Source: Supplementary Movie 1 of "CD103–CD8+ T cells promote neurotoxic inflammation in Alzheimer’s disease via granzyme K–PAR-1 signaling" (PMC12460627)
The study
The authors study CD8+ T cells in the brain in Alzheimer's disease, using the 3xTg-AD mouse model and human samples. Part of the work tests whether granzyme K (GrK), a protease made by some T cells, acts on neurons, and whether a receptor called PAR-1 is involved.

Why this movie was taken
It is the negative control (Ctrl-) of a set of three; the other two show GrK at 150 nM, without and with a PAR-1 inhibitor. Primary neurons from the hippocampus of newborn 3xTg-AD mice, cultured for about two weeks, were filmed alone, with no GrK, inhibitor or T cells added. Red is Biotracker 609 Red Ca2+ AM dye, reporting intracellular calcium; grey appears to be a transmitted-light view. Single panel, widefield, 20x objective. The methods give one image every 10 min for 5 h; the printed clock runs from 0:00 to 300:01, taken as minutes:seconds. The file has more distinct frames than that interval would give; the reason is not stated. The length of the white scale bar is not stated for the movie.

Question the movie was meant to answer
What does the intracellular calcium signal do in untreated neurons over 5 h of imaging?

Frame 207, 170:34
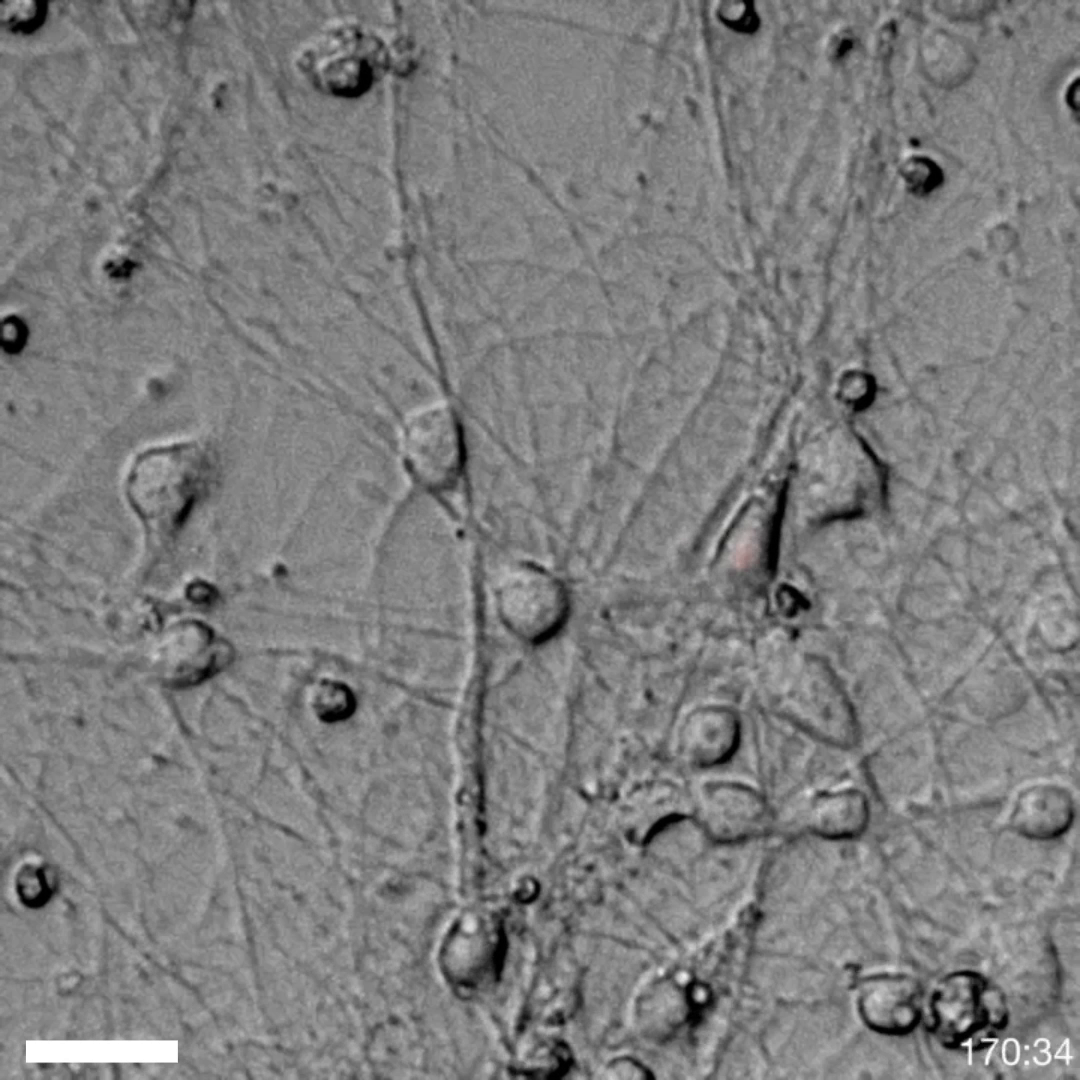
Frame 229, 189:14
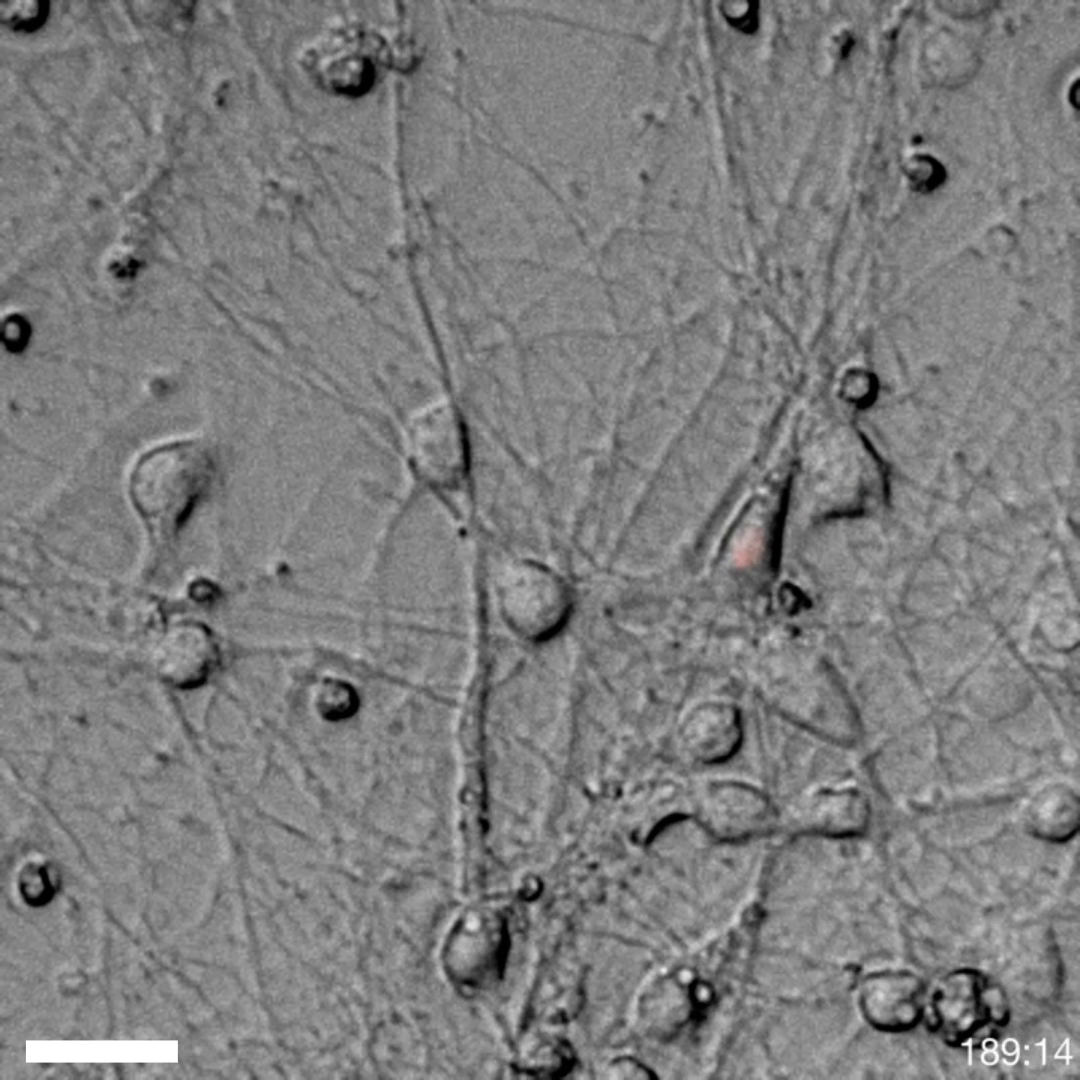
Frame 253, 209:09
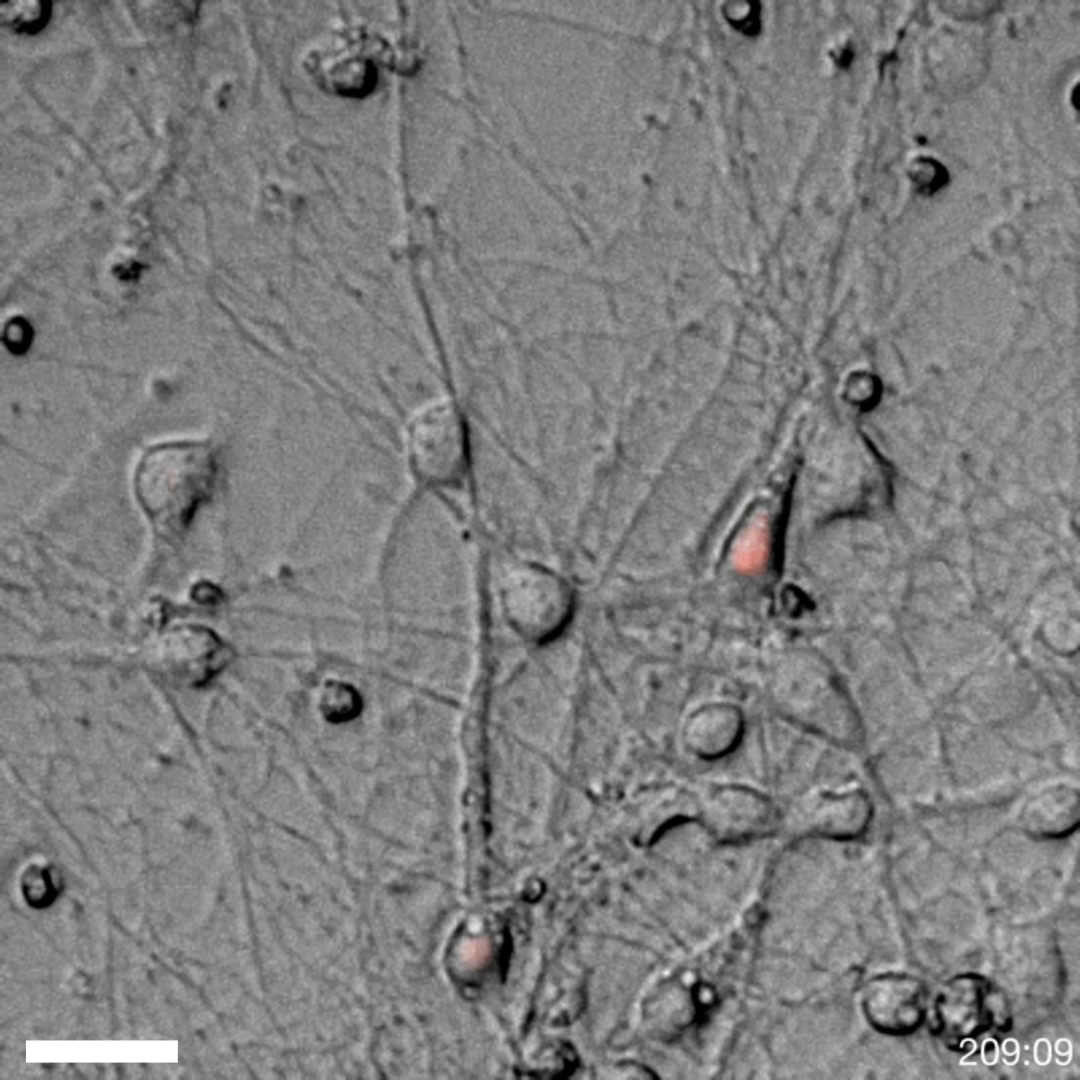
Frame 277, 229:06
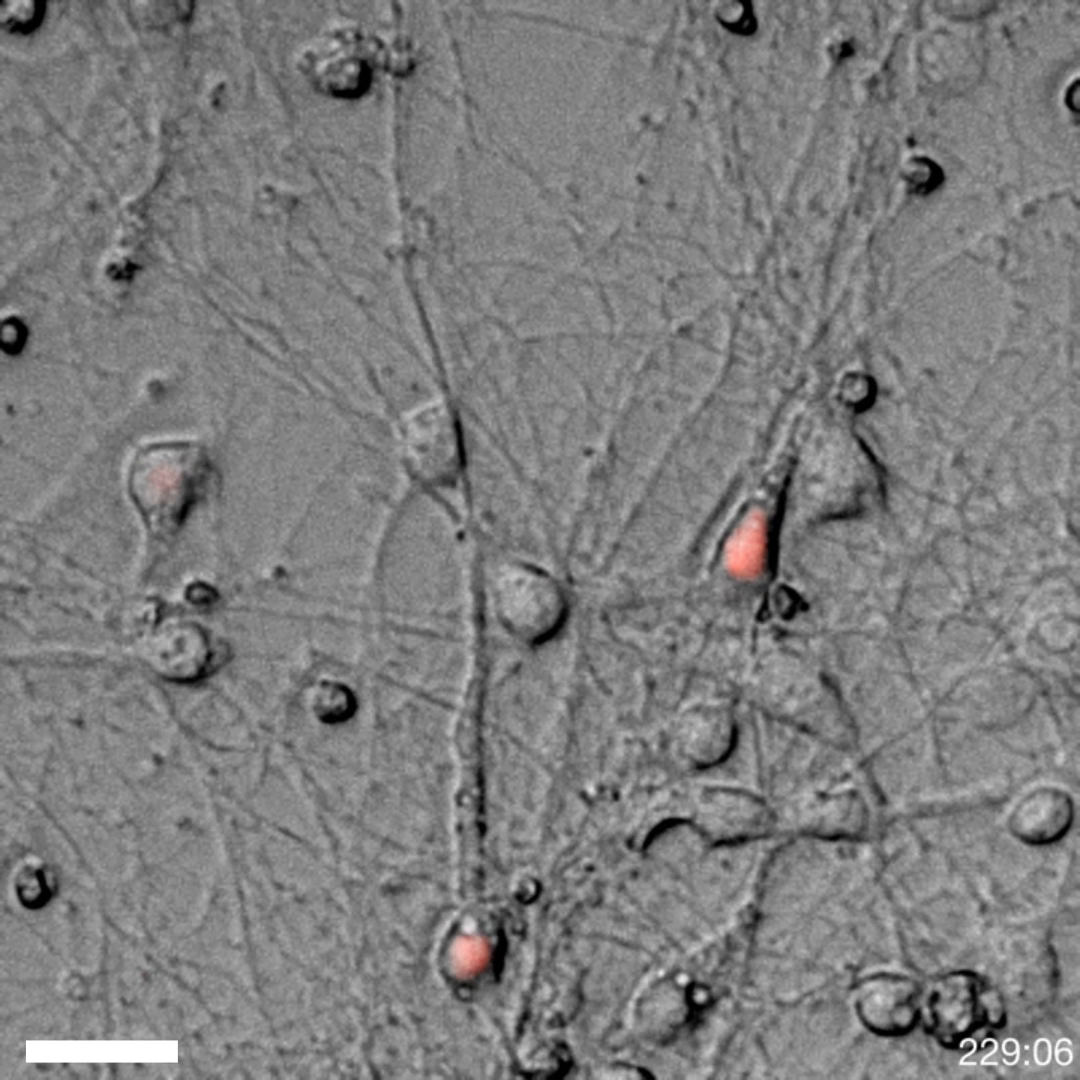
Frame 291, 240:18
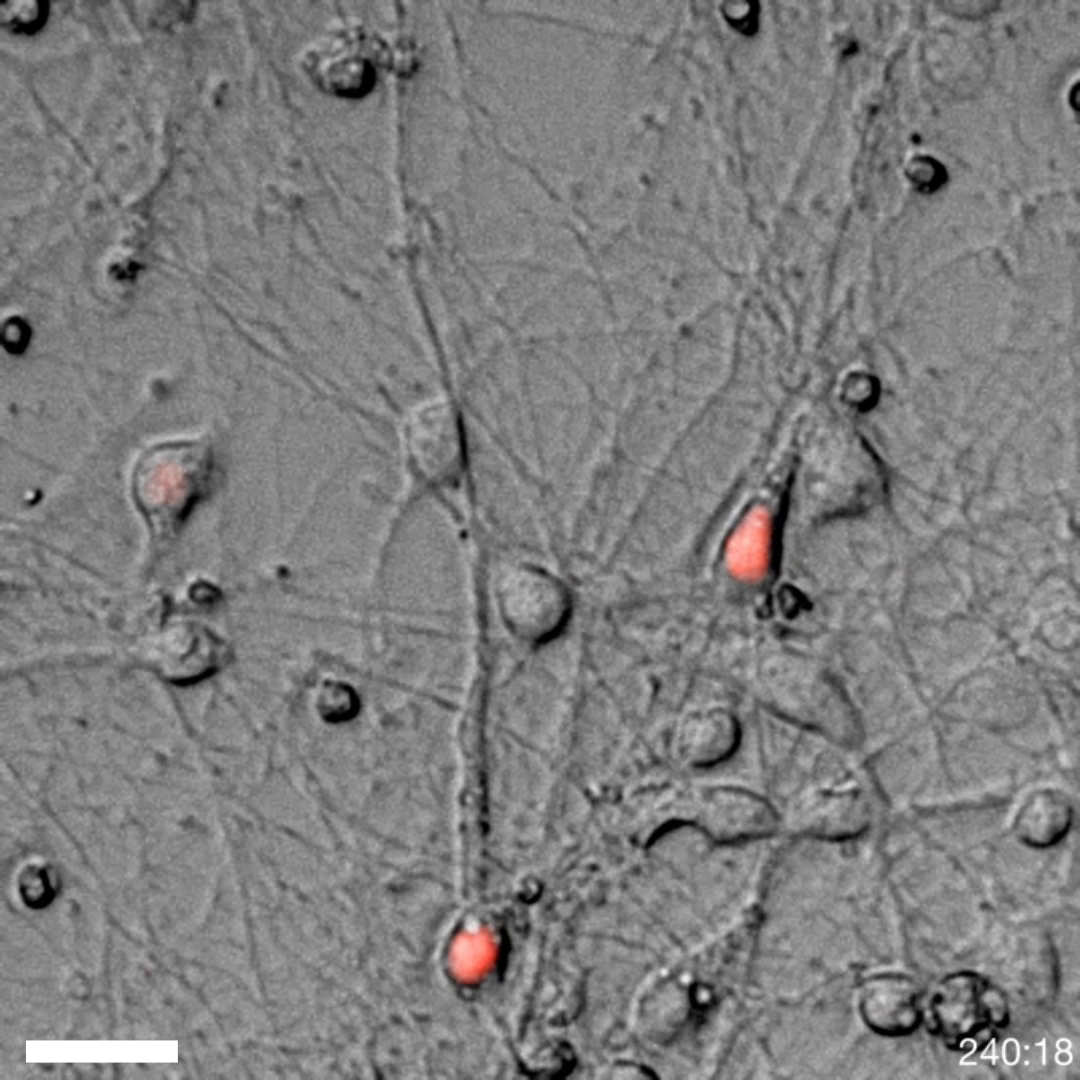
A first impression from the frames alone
Untreated neurons load one by one, each along a nearly monotonic ramp lasting an hour or more. Frames show three well-separated somata crossing the Biotracker threshold at about 160, 191 and 202 min. They then climb over almost every ten-minute sampling, while somata between them stay dark. Neuronal firing transients normally last seconds, so a ramp of this length is better explained by failing calcium clearance, slow leak or store-operated entry, or by progressive dye retention (inference). Staggered onset followed by sustained gain resembles a threshold failure within each cell more than a shared field-wide drift. It happens without GrK, so it sets a background the treated movies must exceed.

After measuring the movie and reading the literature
Untreated neurons light up singly, then keep brightening
In one untreated control field, three neuron bodies cross the display threshold of a calcium dye at different times and keep brightening for about an hour or more while seven neighbours stay dark, but the movie cannot tell a failure of calcium control from slow changes in the dye.

The cause of this signal cannot be tested in these files: no raw data, no calcium-insensitive dye, no chelation and no second untreated field. What is seen is narrower.

Neurons left alone should keep internal calcium low. Seven of seven neighbouring somata sampled here stay dark, but three do not. A wedge-shaped cell crosses the display threshold at about 160 min, a lower soma at 190-200 and a left soma at 200. None then falls: 32 of 32 whole-soma steps, or 15 of 15 centre-box steps if only unclipped samples are kept, just two of them in the lower soma. Two further regions light up, and one of them dips, so four of five are monotonic. The file contains 31 true time points.

The display shapes these curves. Red is cut off at the bottom and clips at the top, so onsets are threshold crossings and the plateaus are not biological. One shared gain with one threshold fits poorly, because the lower soma starts after the wedge cell yet climbs faster. A shared drive with cell-specific offsets could not be tested in these cells, and four of five sampled GrK cells do follow a common course. The timing looks cell-specific, but that is not proved.

I had thought lit cells showed stress beforehand. The check came out mixed: in small boxes two of three exceed all seven dark cells, in larger boxes none does. Only the visible rounding of the lower soma before it reddens remains.

The first reader's clearance-failure mechanism is unsupported rather than excluded. Ionomycin controls in the paper also climb over hours, although ionomycin should act within minutes (established knowledge). The thresholded-area readout is therefore slow in itself, and a long ramp does not time a calcium process (inference). Against a purely dye-based cause, untreated SH-SY5Y cells remain almost flat.

Staggered onset repeats in both treated movies; monotony repeats in only five of nine sampled treated cells.

The paper already plots the rising untreated mean in Fig. 4c-f and uses it as baseline, but not single cells. Cell-by-cell stochastic calcium deregulation, with rare spontaneous cases, is known in cultured cortical neurons, and light harm over hours is known.

Verdict: a real, small observation in one field, most likely ordinary deterioration or dye retention in a few neurons. Raw traces, wild-type neurons, a control kept dark and ionomycin filmed at seconds would decide.

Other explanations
1. Dye effects (late hydrolysis, retention, compartmentation) without a calcium rise: about 0.28. FOR: ionomycin controls, expected to raise calcium within minutes (established knowledge), climb over hours in Fig. 4c,e, Fig. 9b and Supp. Fig. 4d. AGAINST: SH-SY5Y Ctrl- stays almost flat with the same dye; some treated cells fall sharply.
2. One field-wide drift or shared drive crossing the threshold at different times: about 0.1, raised after the check. FOR: in the GrK movie four of five sampled cells follow one another closely (6 pairs, r2 0.956-0.984); in the control the one measurable pair of usable length with the left soma gives 0.87 on 5 points. Any two smooth ramps would correlate, so this is weak. AGAINST: order and slopes contradict a single gain and threshold; the fifth GrK cell does not follow (r2 0.12-0.43); cell-specific offsets below the black point remain possible.
3. Specific clearance failure, leak or store-operated entry, as sole cause: about 0.1. Compatible; no test isolates it.
4. Firing undersampled at 10 min: about 0.02. It should give frequent drops; 15/15 pre-clip steps rise in the three cells.

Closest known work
Nearest opened: PMC9313431. Delayed calcium deregulation in cultured rat cortical neurons is stochastic between cells, with a few spontaneous cases before glutamate (1 of 69 and 1 of 63 in one table as cited; 4 of 205 with MG132). Same: cell-by-cell sustained rise, occasionally unstimulated. Differs: mostly glutamate-driven, sudden jump, 30 s sampling, other dye. Left as new: only that 3 untreated 3xTg-AD somata in one field do it over 70-90 min in a thresholded display.
PMC12460627 (source, opened): population Ctrl- curve plotted, per-cell behaviour not.
PMC6946540 (opened): blue light harms cultured cortical neurons over hours; no calcium ramp, other wavelength and dose.
PMC4868260 (opened): AM dyes work over 24 h after loading in slices and retina; other tissue and dyes.
PMC2835761 (abstract opening only): BAPTA-based dye linked to 10-100 s calcium spikes, not ramps.
PMC6715724 (abstract opening only): impaired mitochondrial calcium efflux in 3xTg-AD; a possible predisposition.

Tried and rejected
Whole-field focus loss as cause: contrast steady. Neighbours brightening in parallel above the black point: 7 of 7 read zero; below it, untestable. Plateaus in the bright cells: clipping. Contrast rise as a sign of stress in lit cells: came out mixed, depends on box size, and no longer used as support beyond the lower soma's visible rounding. Shared-drive fit with free offset: untestable for the three named cells, high in four GrK cells. Treatment comparison: not attempted, one field each and unknown display scaling. One script stopped with an index error and was rerun. Ten literature searches gave no match for hour-long ramps in untreated neurons, weak evidence of absence.

